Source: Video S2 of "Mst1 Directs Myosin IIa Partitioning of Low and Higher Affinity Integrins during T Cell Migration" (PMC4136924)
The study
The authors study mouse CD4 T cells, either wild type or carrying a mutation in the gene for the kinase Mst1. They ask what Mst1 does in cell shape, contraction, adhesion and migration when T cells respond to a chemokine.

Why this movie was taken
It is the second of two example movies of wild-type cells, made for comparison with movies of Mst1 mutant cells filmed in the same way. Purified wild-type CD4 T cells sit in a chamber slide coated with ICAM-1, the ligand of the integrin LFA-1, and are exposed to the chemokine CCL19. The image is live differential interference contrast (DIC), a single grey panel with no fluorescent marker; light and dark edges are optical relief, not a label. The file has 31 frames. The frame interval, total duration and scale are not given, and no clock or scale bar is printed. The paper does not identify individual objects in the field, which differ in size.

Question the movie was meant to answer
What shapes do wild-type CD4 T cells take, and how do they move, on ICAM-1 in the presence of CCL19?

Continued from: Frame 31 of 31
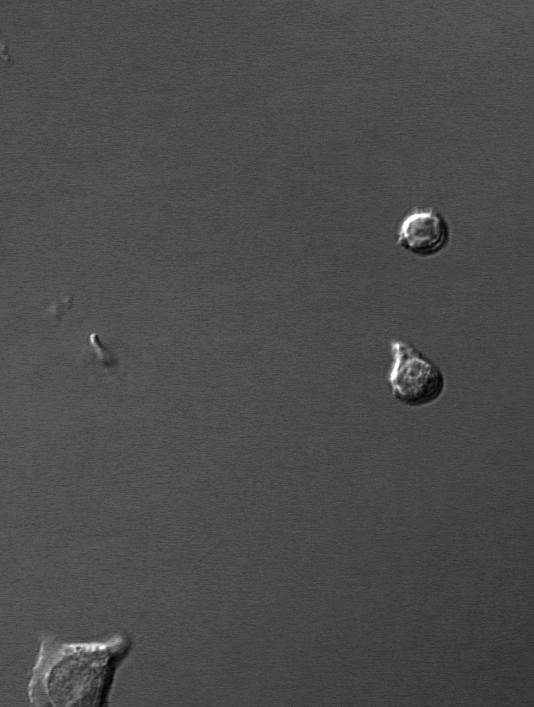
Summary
CCL19 is known to promote actin assembly and LFA-1 activation through CCR7, while ICAM-1 gives LFA-1 a grip. Migration requires protrusion, adhesion and myosin II contraction to stay coupled. No molecule is visible here, so these roles are inferred.

The large cell, possibly an activated T cell, kept them coupled. It passed the small round cell (frames 1–8), stretched and pulled its tail in (9–11), then advanced smoothly while lamellae formed, folded and were replaced. It turned further from frame 25 and was partly out of view by 31, after more than five body lengths.

The lower cell polarised intermittently. Its front protruded and collapsed while its rear often caught up (18–20). It gained about two cell lengths, nearly all in one direction by frame 24, then shifted sideways by less than half a length: slow, halting crawling.

The small round cell was pushed about half a diameter by the large one (1–5), slipped back (5–8), and ended less than half a diameter from its start, with brief ruffling at 29. Another round cell left early, in the same direction and at about the same speed as debris floating by later, so it was probably drifting.

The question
The movie answers this partly. Cells were round (frames 1, 17), spindle-shaped or oval with ruffles, spikes or knobs (8, 17, 22), or cone-tipped (31). The large cell migrated fastest and most persistently, as a teardrop or broad-fronted cell with a narrow tail (8, 17, 22). That form resembles the large crawlers in the study's other wild-type example of migrating CD4 T cells, but identity is not shown here. The lower cell crawled slowly by unstable protrusion and rear retraction (18–24). The round cell stayed nearly in place. With so few cells, no time or length scale, no visible gradient, and no CCL19-free or mutant comparison here, the movie cannot give typical speeds or show what CCL19 or Mst1 contributes.

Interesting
1. The best migrator covers three to four times the area of its smaller neighbours, with a big nucleus and granules gathered behind it. Part of this is spreading. It could be an activated T-cell blast, since T cells enlarge on activation (PMC10625614), or a contaminating myeloid cell such as a CCR7-bearing dendritic cell. I lean toward the blast, with moderate confidence, because similar cells feature in the companion movies. Staining for CD4, TCRβ, CD44, CD11b and CD11c after filming would test this.

2. The lower cell repeatedly protruded from its upper region, even after rounding up (frames 17–18, 31). Its advance to frame 24 ran nearly opposite to passing debris. A retained cortical bias could explain this. So could the flow: CD4 T cells migrate upstream on ICAM-1 under shear (PMC6527389), although the drift here is slow and its shear unknown. Confidence is low, with one cell and sideways protrusions. Filming many cells in still medium, then with flow reversed, with F-actin and centrosome reporters, would separate these.

3. The large cell's tail looked blurred and perhaps raised, yet fibres intermittently trailed it (frames 17, 24, 29). T cells on ICAM-1 can hold an adherent lamellipod and a detached, upward-pointing uropod (PMC10651737), so this may be a uropod tethered by a few strands. I am fairly confident the fibres are retraction fibres, less so that the tail is raised. Interference reflection microscopy, LFA-1 blockade and myosin II inhibition would test this.

